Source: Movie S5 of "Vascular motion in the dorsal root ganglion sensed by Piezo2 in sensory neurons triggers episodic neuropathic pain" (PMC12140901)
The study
The authors image the lumbar dorsal root ganglion (DRG, which holds sensory neuron cell bodies) in living, anaesthetised mice with spared nerve injury (SNI), a neuropathic pain model in which two branches of the sciatic nerve are tied and cut. They study spontaneous activity of sensory neurons and the small blood vessels around them.

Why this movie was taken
It is an example recording from one SNI mouse. The text links it to recordings after intraperitoneal phenylephrine, a vasoconstrictor; the caption does not mention the drug, so whether frames before injection are included is unsure. Green is GCaMP6s, a calcium indicator in sensory neurons but not sympathetic neurons, brighter when calcium rises. Blood vessels appear dark. Single view, widefield fluorescence, 4x objective, typically 1.25 to 1.67 frames per second; no clock or scale bar is seen in the first and last frames. A white asterisk, added by the authors, marks a site of interest in some frames.

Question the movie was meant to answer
Where and when do neurons in the ganglion change brightness, do they do so singly or in groups, and do the blood vessels change in any way during the recording?

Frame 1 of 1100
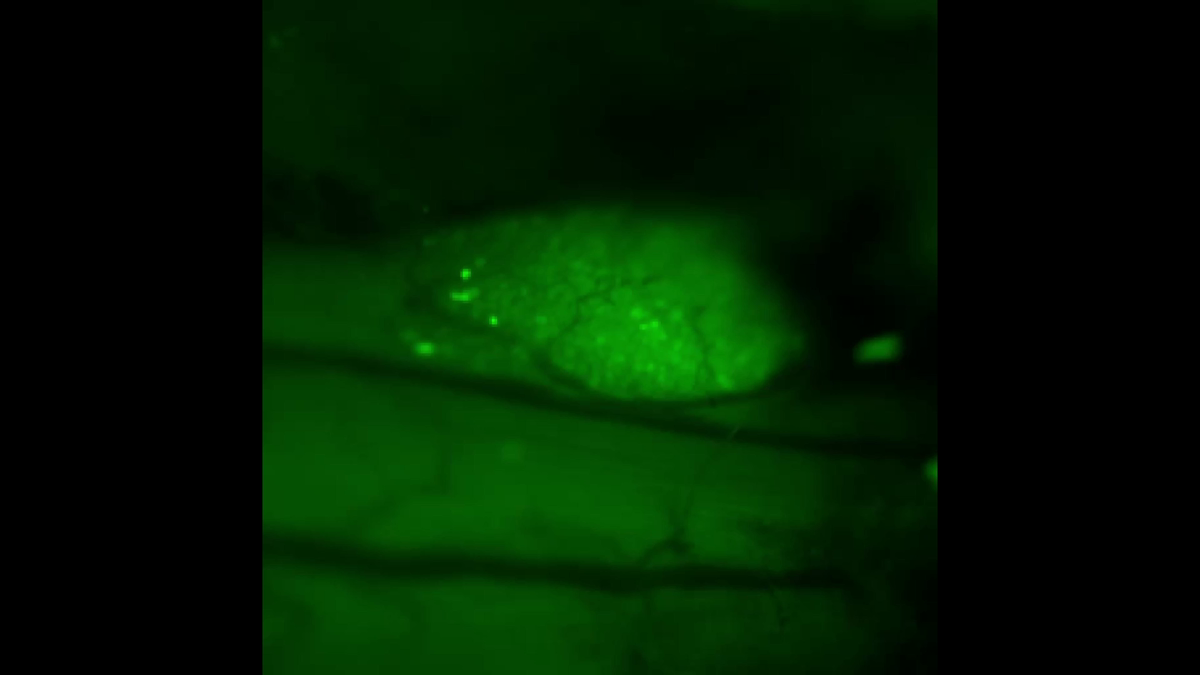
The lumbar dorsal root ganglion is the oval, grainy body at the centre, packed with the cell bodies of sensory neurons, each normally wrapped in satellite glia. Their axons carry signals from skin, muscle and viscera to the spinal cord; the soma sits on a side branch and usually fires little unless impulses invade it. After nerve injury, other work shows that some somata become sources of spontaneous firing, and this opens voltage-gated calcium channels, so GCaMP6s brightens.

The ganglion is also densely vascularised. Blood lacks the indicator and absorbs light, so thin branching vessels run as dark lines between the neurons, and wider vessels skirt the ganglion and cross the neighbouring tissue, probably nerve root or spinal cord. The experiment asks whether neurons fire alone or as neighbouring groups, and whether vessel changes accompany this, since phenylephrine would contract vascular smooth muscle through alpha-1 receptors.

At this moment most neurons sit at a modest, similar GCaMP6s level, with no obviously active cluster. A few somata near one end, and some in the central field, are much brighter. They may be firing, but one frame cannot separate that from persistently high calcium, strong indicator expression or damaged cells. The fine vessels are visible, providing a baseline for their calibre.

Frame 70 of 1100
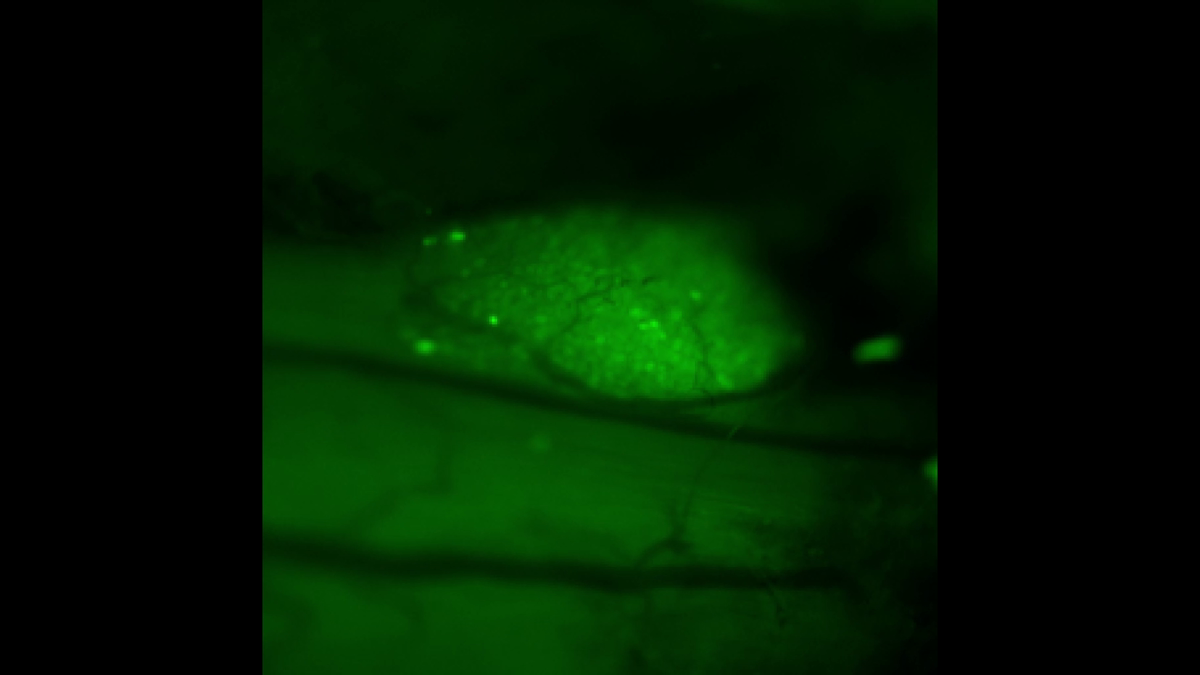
A few sensory neurons at the tapered end of the ganglion are going through slow calcium events, while most of the population stays quiet. The bright somata there at the start lose their GCaMP6s signal: an adjoining pair fades by about frame 24, and a soma beside it dims more gradually. So these were active cells, not just strong expressers, and the first note undersold a possible local group.

By frame 24 another soma at the ganglion's margin has lit up, and its neighbour follows by frame 35, peaking as the first declines. Such slow decay suggests sustained firing or slow calcium clearance rather than single spikes. The stagger could reflect a shared local influence, such as satellite-glia coupling or vessel-derived signals, but chance is possible. Two steadily bright somata nearby remain ambiguous.

The spot sliding across the central field drifts in step with one outside the ganglion, so it is probably not a neuron. Vessel calibre shows no clear change.

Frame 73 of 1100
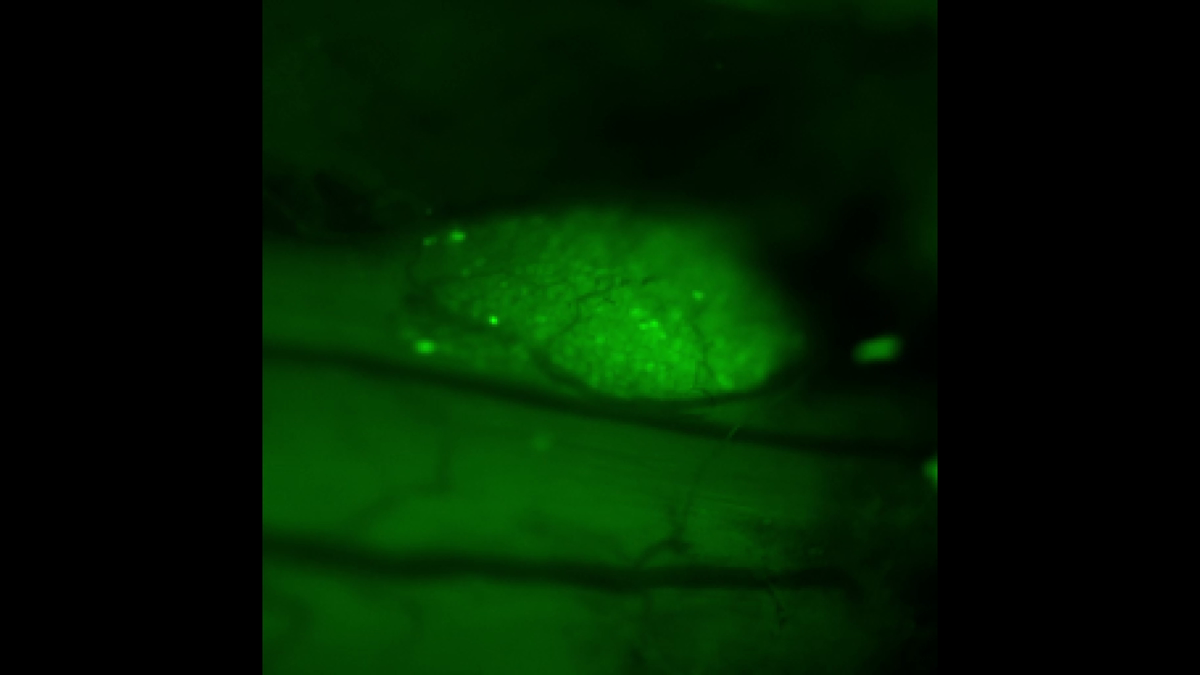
The sensory neurons start no clear new calcium event over these three frames, roughly two seconds at the typical acquisition rate. The marginal soma that lit up late in the last interval still holds GCaMP6s signal with at most a slight decline. This fits the slow decay described before, where calcium is cleared over many seconds, or continued firing keeps replenishing it. The two steadily bright somata nearby and the bright cluster in the central field stay essentially constant, so they could still be tonically active, high-calcium or simply strong expressers. The rest of the population stays quiet, with no group of neighbours brightening together.

The fine central vessels look slightly less broken up by the end, but their course and width do not clearly change. A small breathing-related shift in focus would explain this better than contraction of vascular smooth muscle. The larger vessels also keep their calibre.

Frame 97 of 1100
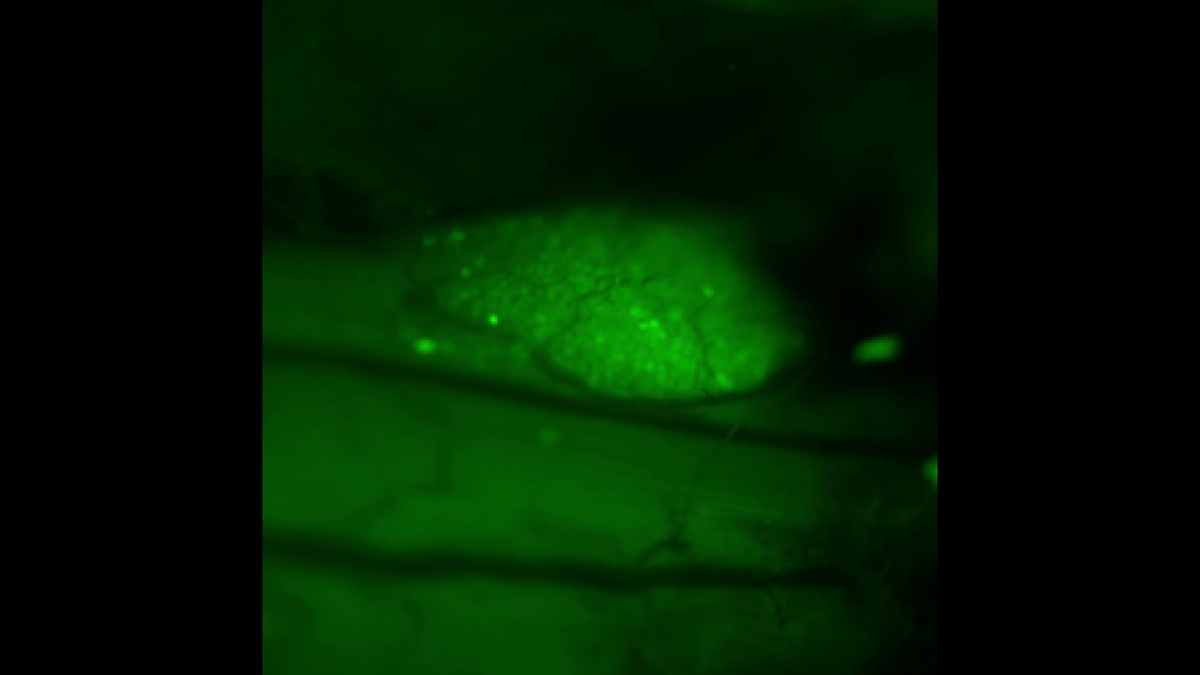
The sensory neurons at the tapered end continue their slow, staggered calcium activity. The marginal soma that held its GCaMP6s signal in the last note now loses most of it, falling mainly between about frames 77 and 89 and approaching its dim neighbour's level by frame 97. Firing has probably slowed or stopped, letting calcium pumps and mitochondrial uptake clear the load over roughly ten seconds or more.

As it fades, a small soma deeper in the same end brightens modestly, from about frame 81 to a broad peak near 97. Its position matches the soma that was bright at the start and faded over the first 50 frames, and the adjoining pair beside it, also active at the start, rises slightly with it. The same few neurons are therefore firing a second, weaker time, so this end behaves more like a small set of recurrently active cells than a signal handed on to new ones. Shared excitability or satellite-glia coupling could explain the repeat, but so could independent firing of a few injured neurons.

The steadily bright somata and central cluster remain essentially unchanged, and the vessels show no clear constriction or dilation, so nothing here links this activity to a change in vessel calibre.

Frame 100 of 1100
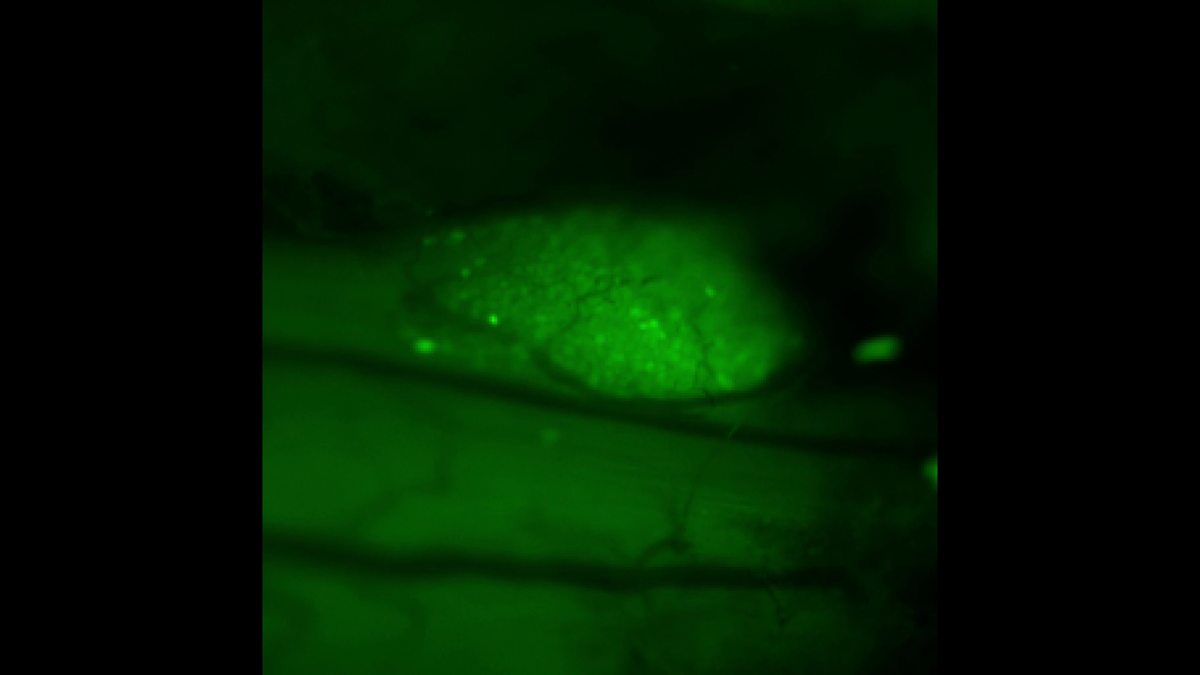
The sensory neurons start no clear new calcium event in these three frames, about two seconds at the typical rate. At the tapered end, the marginal soma that had just lost its GCaMP6s signal stays near its dim neighbour's level, and the small soma deeper in that end keeps its modest signal. Its calcium is therefore neither climbing further nor visibly clearing, which fits slow clearance or continued low-rate firing, though two seconds is too short to tell these apart. No third cell has yet joined the handover, so this interval neither strengthens nor weakens the idea of a linked local group.

The steadily bright soma near the ganglion's lower edge and the central cluster hold their level, and the wider population remains quiet rather than brightening together. The fine central vessels and the larger vessels keep their course and calibre, so there is no sign of smooth-muscle contraction during this lull.

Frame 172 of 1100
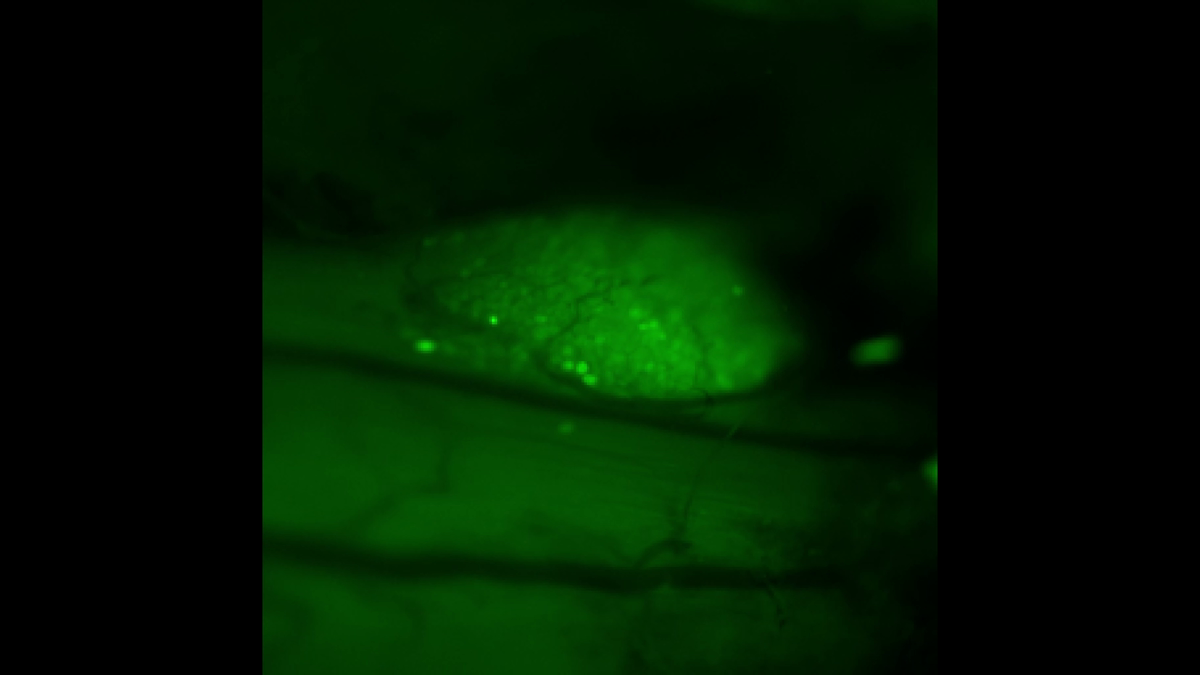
A group of neighbouring sensory neurons now becomes active, the clearest local cluster so far and at a new site beside the vessel along the ganglion's margin. No cell stands out there through frame 136. One soma has lit up by frame 148, and an adjacent soma is far brighter by frame 160, when a third is just visible. By frame 172 the second has partly faded while the third has brightened. The cells overlap but do not peak together, with steps of several seconds, too slow for direct electrical spread. Local potassium, ATP or satellite-glia signalling, or a shared vascular trigger, could recruit them.

At the tapered end, the small soma that had held its signal fades early in this interval.

The marginal vessel shows no convincing narrowing: beside the cluster its dark column is as wide at frame 171 as at 137, and only about a fifth slimmer near 159, where glare from the bright somata cuts into its edge. The large vessels outside the ganglion also keep their calibre, so a vascular trigger for this cluster has no visible support.

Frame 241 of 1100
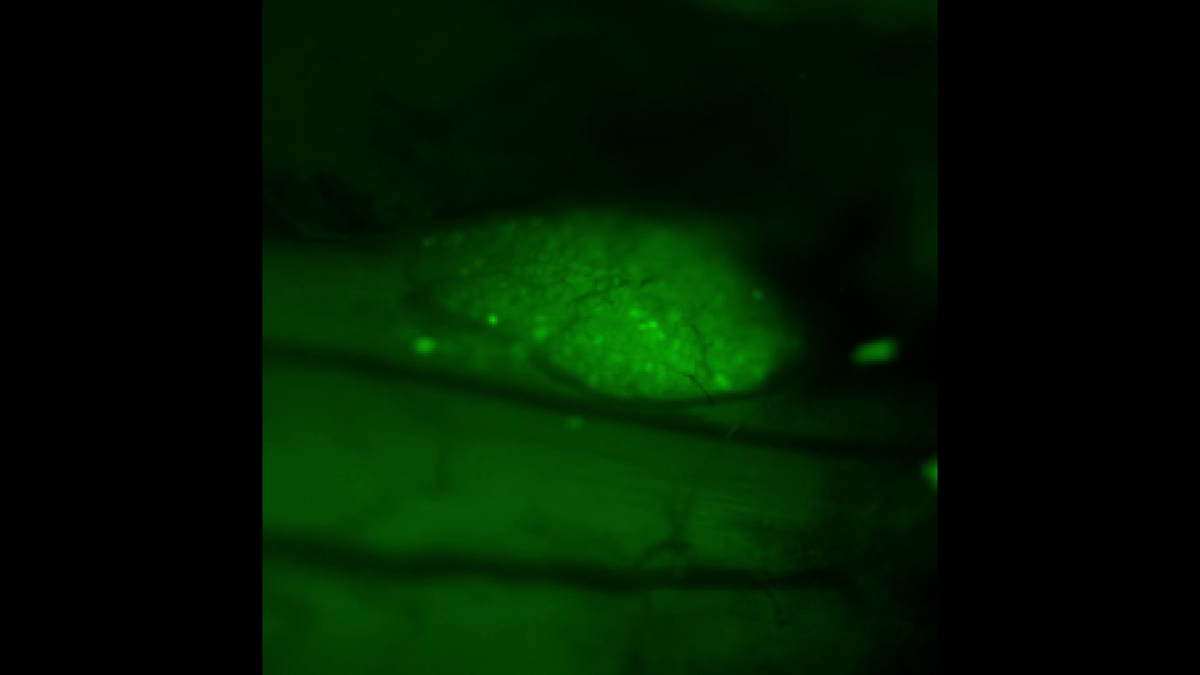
The first members of the cluster beside the marginal vessel fall silent while activity creeps to their neighbours. The two brightest somata are dimmer at frame 183, faint by 195 and indistinguishable by 207, so firing has probably stopped and pumps and mitochondria are clearing the calcium. Meanwhile two somata a little farther inside the ganglion brighten from about frame 175, peak near 190 to 200 and fade by 241. A soma just across the marginal vessel rises over the same period and is still raised at 241. A slow local signal moving outward would fit this order, though independent firing is possible.

A thin vessel near the opposite end then moves abruptly. Until frame 213 it is a short hook where it meets the large vessel at the ganglion's edge. By frame 215, one to two seconds later, its bend has jumped inward by more than a soma diameter, so it now lies across the neurons. The somata beneath shift far less, and a broader forked vessel in the same place stays put. The thin vessel therefore probably lies on the surface and moves independently, perhaps through a sudden pressure or tension change or smooth-muscle contraction; whether its calibre changed cannot be told. No soma beside it has fired by 241.

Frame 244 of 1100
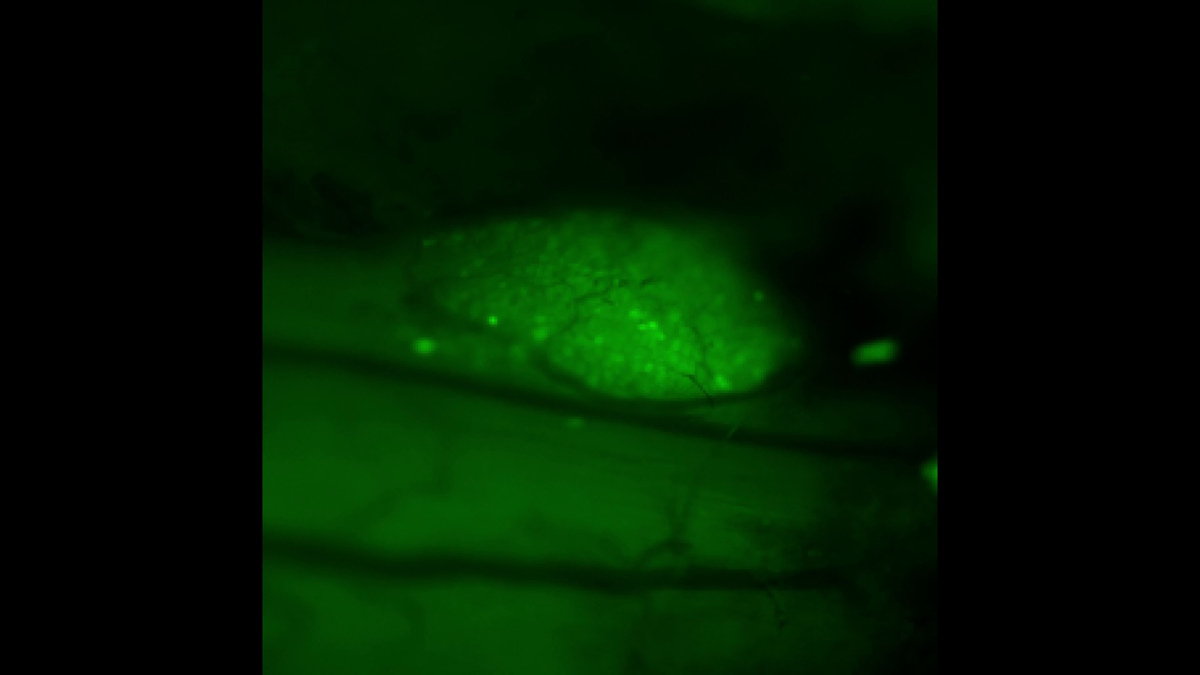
The sensory neurons stay in the lull that followed the marginal cluster's burst, with no soma clearly starting or ending a calcium event over these three frames, about two seconds at the typical rate. The cluster's members remain indistinguishable from their neighbours, so their firing has not resumed. The whole field brightens by roughly 6 to 10 per cent in one step, but the neighbouring nerve tissue and dark surroundings rise with the ganglion, so this is a change in illumination or exposure and not calcium entering the neurons.

The soma across the marginal vessel keeps part of the GCaMP6s signal it gained earlier, which fits low-rate firing or slow clearance. The central cluster also holds its level.

The thin vessel that jumped inward over the neurons near the opposite end stays in its new position, and the neurons it now crosses remain quiet. The marginal and larger vessels show no clear narrowing. If that movement is going to affect the neurons below, it does not do so at once.

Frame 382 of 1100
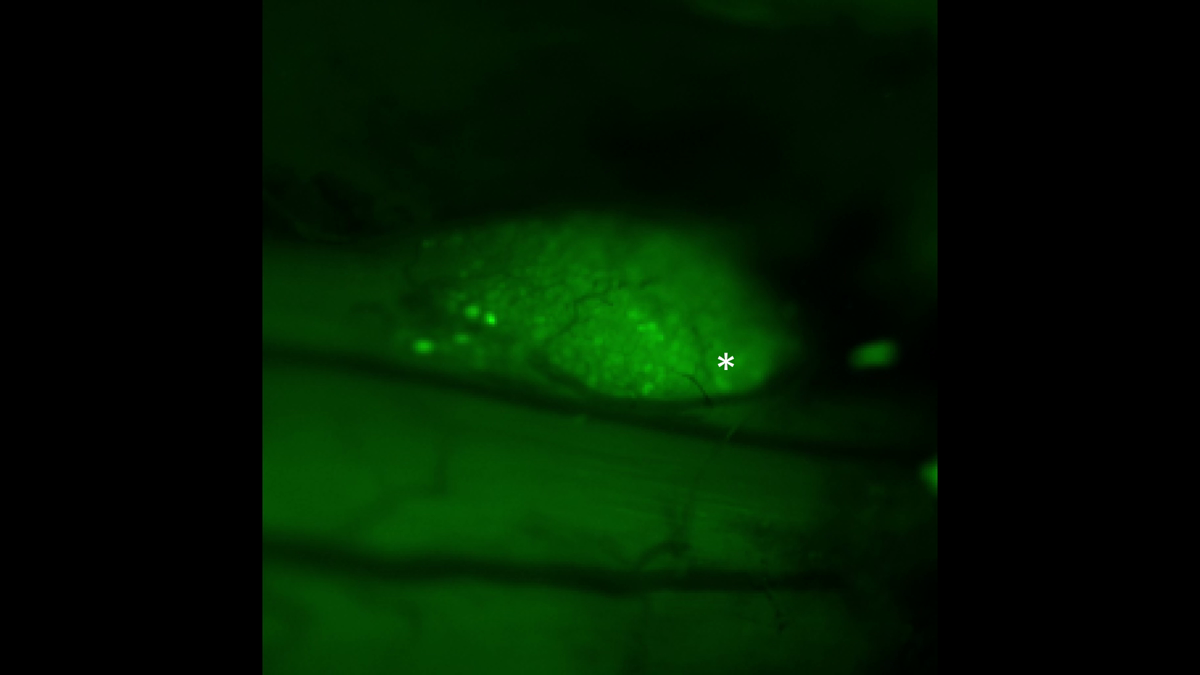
A large group of sensory neurons now fires toward the ganglion's blunt end, on both sides of the thin vessel that had jumped inward. None stands out at frame 244. Two somata on opposite sides of the deeper, forked vessel light up at about frame 251, a packed group beside the thin vessel follows at 255 to 259, and a soma at the ganglion's edge joins by about 263. Recruitment of some eight to ten cells thus takes roughly 7 to 10 seconds, with silent neighbours left between them. Most dim by frame 290 and are near baseline by 313.

The burst begins about 22 to 29 seconds after the vessel's jump at frame 215, in the neurons the vessel came to lie over. Tugging on the tissue or a change in local perfusion could have triggered it, but one pairing cannot exclude chance. Staggered onset suits a diffusible signal such as potassium or ATP, or satellite-glia coupling.

The authors' asterisk then marks this site. The thin vessel looks fainter around frames 350 to 375, but the deeper vessel fades equally as this end goes out of focus, so this is not evidence of constriction.

By frame 382 two somata at the tapered end have brightened beside the steadily bright ones; at least part of this is probably new activity, since refocusing alone should affect more of their neighbours.

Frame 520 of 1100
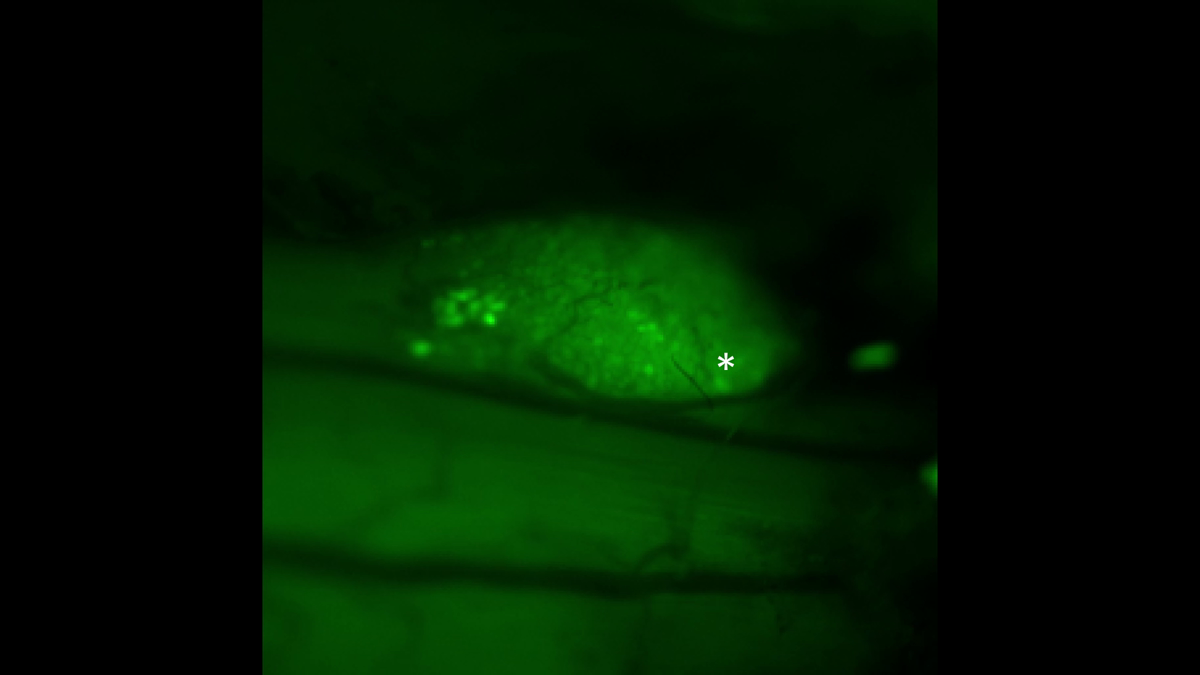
A compact group of roughly ten neighbouring sensory neurons at the tapered end fires, and its recruitment is stepwise. The adjoining pair that was active when the movie began brightens first, at about frames 501 to 505; neighbours follow from 507, and by 515 to 521 all are bright around a soma that was already active. The spread takes about 11 to 14 seconds, far slower than electrical conduction. The rest of the ganglion does not brighten with them, and refocusing cannot explain so local a rise. The site that earlier showed single, staggered events can therefore also fire as a group, led by the same cells, which strengthens the case for a shared local signal, whether chemical, glial or vascular.

Before this, one of the two somata noted at frame 382 fades by frame 405 while that end is still sharp, confirming a real transient.

The thin vessel near the asterisk regains its contrast together with the deeper vessel as the blunt end comes back into focus. Between frames 495 and 497 it moves again, snapping from a bent to a straight line within about two seconds while the somata under it shift far less. The neurons beside it stay quiet through frame 520, so such a movement does not always recruit its neighbours. The tapered-end group ignites a few seconds later, but it lies far away.

